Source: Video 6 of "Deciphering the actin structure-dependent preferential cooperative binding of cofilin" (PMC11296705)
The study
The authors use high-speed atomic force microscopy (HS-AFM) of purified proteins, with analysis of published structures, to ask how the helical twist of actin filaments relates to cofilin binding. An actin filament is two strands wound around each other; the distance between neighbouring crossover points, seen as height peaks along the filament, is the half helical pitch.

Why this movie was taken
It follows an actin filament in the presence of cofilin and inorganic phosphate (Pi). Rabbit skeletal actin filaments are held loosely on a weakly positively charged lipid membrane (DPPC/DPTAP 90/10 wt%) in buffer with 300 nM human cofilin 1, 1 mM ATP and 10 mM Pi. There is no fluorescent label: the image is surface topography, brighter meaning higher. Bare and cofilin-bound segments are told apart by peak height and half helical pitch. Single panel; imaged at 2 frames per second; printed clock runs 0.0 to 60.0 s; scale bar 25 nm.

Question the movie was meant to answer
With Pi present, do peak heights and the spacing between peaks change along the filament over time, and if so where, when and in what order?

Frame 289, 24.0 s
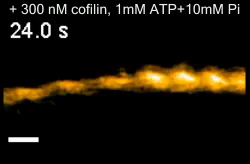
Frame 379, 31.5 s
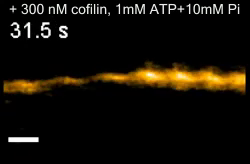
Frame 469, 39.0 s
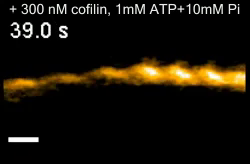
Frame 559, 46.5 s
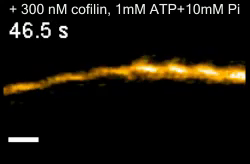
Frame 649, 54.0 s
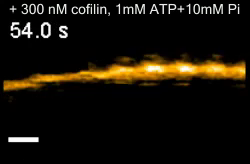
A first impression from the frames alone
The boundary turn repeatedly reaches cluster-like twist without being captured, then commits. Seen: during the stall the boundary crossover moves to about 21-26 nm from the cluster (near 30.5-31, 35 and 36.5-37 s), stays low and moves back. From about 44 s it remains short, and intermittent height follows. Inference: overtwist at the edge may be necessary but not sufficient for stable occupancy, with a reversible pre-binding state and a separate commitment step. Pi could act on that second step by slowing cofilin capture while leaving the twist fluctuation intact, which would make the two steps visible separately.

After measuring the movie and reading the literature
Actin twist flickers at cofilin edge before growth
In one filament, the first uncovered turn beside a cofilin patch probably tightened and relaxed once (1 of 3 candidate events is robust) before it stayed tight, but whether it was free of cofilin while tight, and whether capture is a separate step, was not shown.

What is not tested comes first. No label shows cofilin here, raw heights are not available, and no matched movie without Pi was measured. The cause of the twist changes and any role of Pi are therefore untested.

Cofilin tightens the actin helix, and earlier AFM work showed that the bare turn on one side of a cluster is tightened before cofilin fills it. The first reader proposed that during a pause this turn tightened several times, let go, and later tightened for good.

I removed duplicates, straightened the filament and measured crest spacings. In 38 images from 22 to 40.5 s, the edge turn averaged 32.2 nm with SD 4.0, against 1.3-1.7 nm SD for two cofilin turns and the distal bare turn. Of three candidate excursions, one is robust: 28.1, 24.3, 28.6 nm at 30.5-31.5 s with all six estimators. The other two fail a detrended estimator. A noise null gave no three-image run, but its threshold was chosen afterwards and its noise comes from quieter bare actin. So 'repeatedly' is not secure.

Was the turn free of cofilin? P4 stayed low against the cluster and its height did not follow its pitch (p=0.17). Yet the surface 25 nm from the cluster rose by 0.12 display units, about three times what selection produces. A few transient cofilins remain possible, as does peak hopping: the authors' earlier paper puts pitch error at 2.3-3.0 nm.

The later shortening is real: 25.3 SD 1.5 nm from 44 to 53 s. Height was already up at 44.0 s, with at most one uncertain short, low image before it; short, low images recur at 46.0-46.5 s. The earlier P2-P3 turn stayed short for about 4.5 s at modest height. These favour twist leading occupancy, without showing a separate capture step. Imaging also changed at 41-41.5 s.

Video 10, also with Pi, has an intermediate edge turn with dips of at most two images, in 12 of 47 fitted images, and 13 failed fits. It does not repeat the three-image event.

The source's Fig. 7B plots this trace, dips included, while Table 6 gives one 5.5 s lag ending at 36 s. The plotted P4 height does not stay up after 36 s, so that entry looks premature. In the paper, growth in shortened turns did not differ significantly between ADP and ADP.Pi, while Pi narrowed twist variation; neither supports the Pi proposal.

Overall: one edge with an intermediate, jittery pitch is shown; a reversible cofilin-free state followed by separate capture is possible but unproved.

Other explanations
1. Transient partial cofilin occupancy about 25 nm from the cluster (about 20%). FOR: local surface rise 0.12 vs 0.04 expected from selection. AGAINST: small, no correlation of pitch with P4 relative height (p=0.17), no height rise in short images of Video 10, no label.
2. Localisation artefact for all events: shoulder or split crest (about 13%). FOR: 2 of 3 events fail the detrended estimator. AGAINST: 30.5-31.5 s run.
3. True cofilin-free reversible overtwist, then separate capture (about 12%), the reader's proposal. FOR: P4 low against the cluster; P2-P3 short for about 4.5 s at modest height; short, low images at 46.0-46.5 s. AGAINST: 1 robust reversal in 1 filament, not repeated as a run in Video 10; height already 0.50 at 44.0 s; at most one uncertain short, low image before it.
4. Pi slows capture but leaves fluctuation intact: not tested here (no matched no-Pi measurement). AGAINST, in the paper: growth in shortened turns 10.0 vs 8.3 molecules/HHP/s, p=0.48, n=22 and 28; turns under 30 nm are 5.8% in ADP vs 1.1% in ADP.Pi.
5. Imaging change at 41-41.5 s may shift apparent height and timing of commitment; cluster pitch did not change.

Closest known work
Nearest opened: PMC4337605 (Ngo 2015, passages): same assay in ADP/ATP without Pi; the bare pointed-end turn is short, shortening precedes height rise, heights rise gradually or in two substeps, and peak-location error is given. Left as new: only the reversal of a shortening before growth, and that rests on 1 robust event. PMC11296705 (source, opened): plots the same trace with the dips and claims shortening before binding; does not name reversals. PMC7961102 (not opened, abstract): boundary structures, not time series. PMC10599439 (not opened, abstract): equilibrium binding model.

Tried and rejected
First ridge tracking lost the filament on the left; replaced by path tracking with arc length. Six peak estimators compared. Pitch vs P4 height rho -0.26, p=0.12; vs relative height rho -0.23, p=0.17: no clear link. Duplicate images removed. Internal repeat at P2-P3: one relaxing image at 2.0 s, within possible error. Not run: a null with cluster-flank noise, a null for Video 10, quantification of Video 9 (filaments overlap), calibration of display units to nanometres. Five literature searches found no paper on failed shortening at cofilin edges.

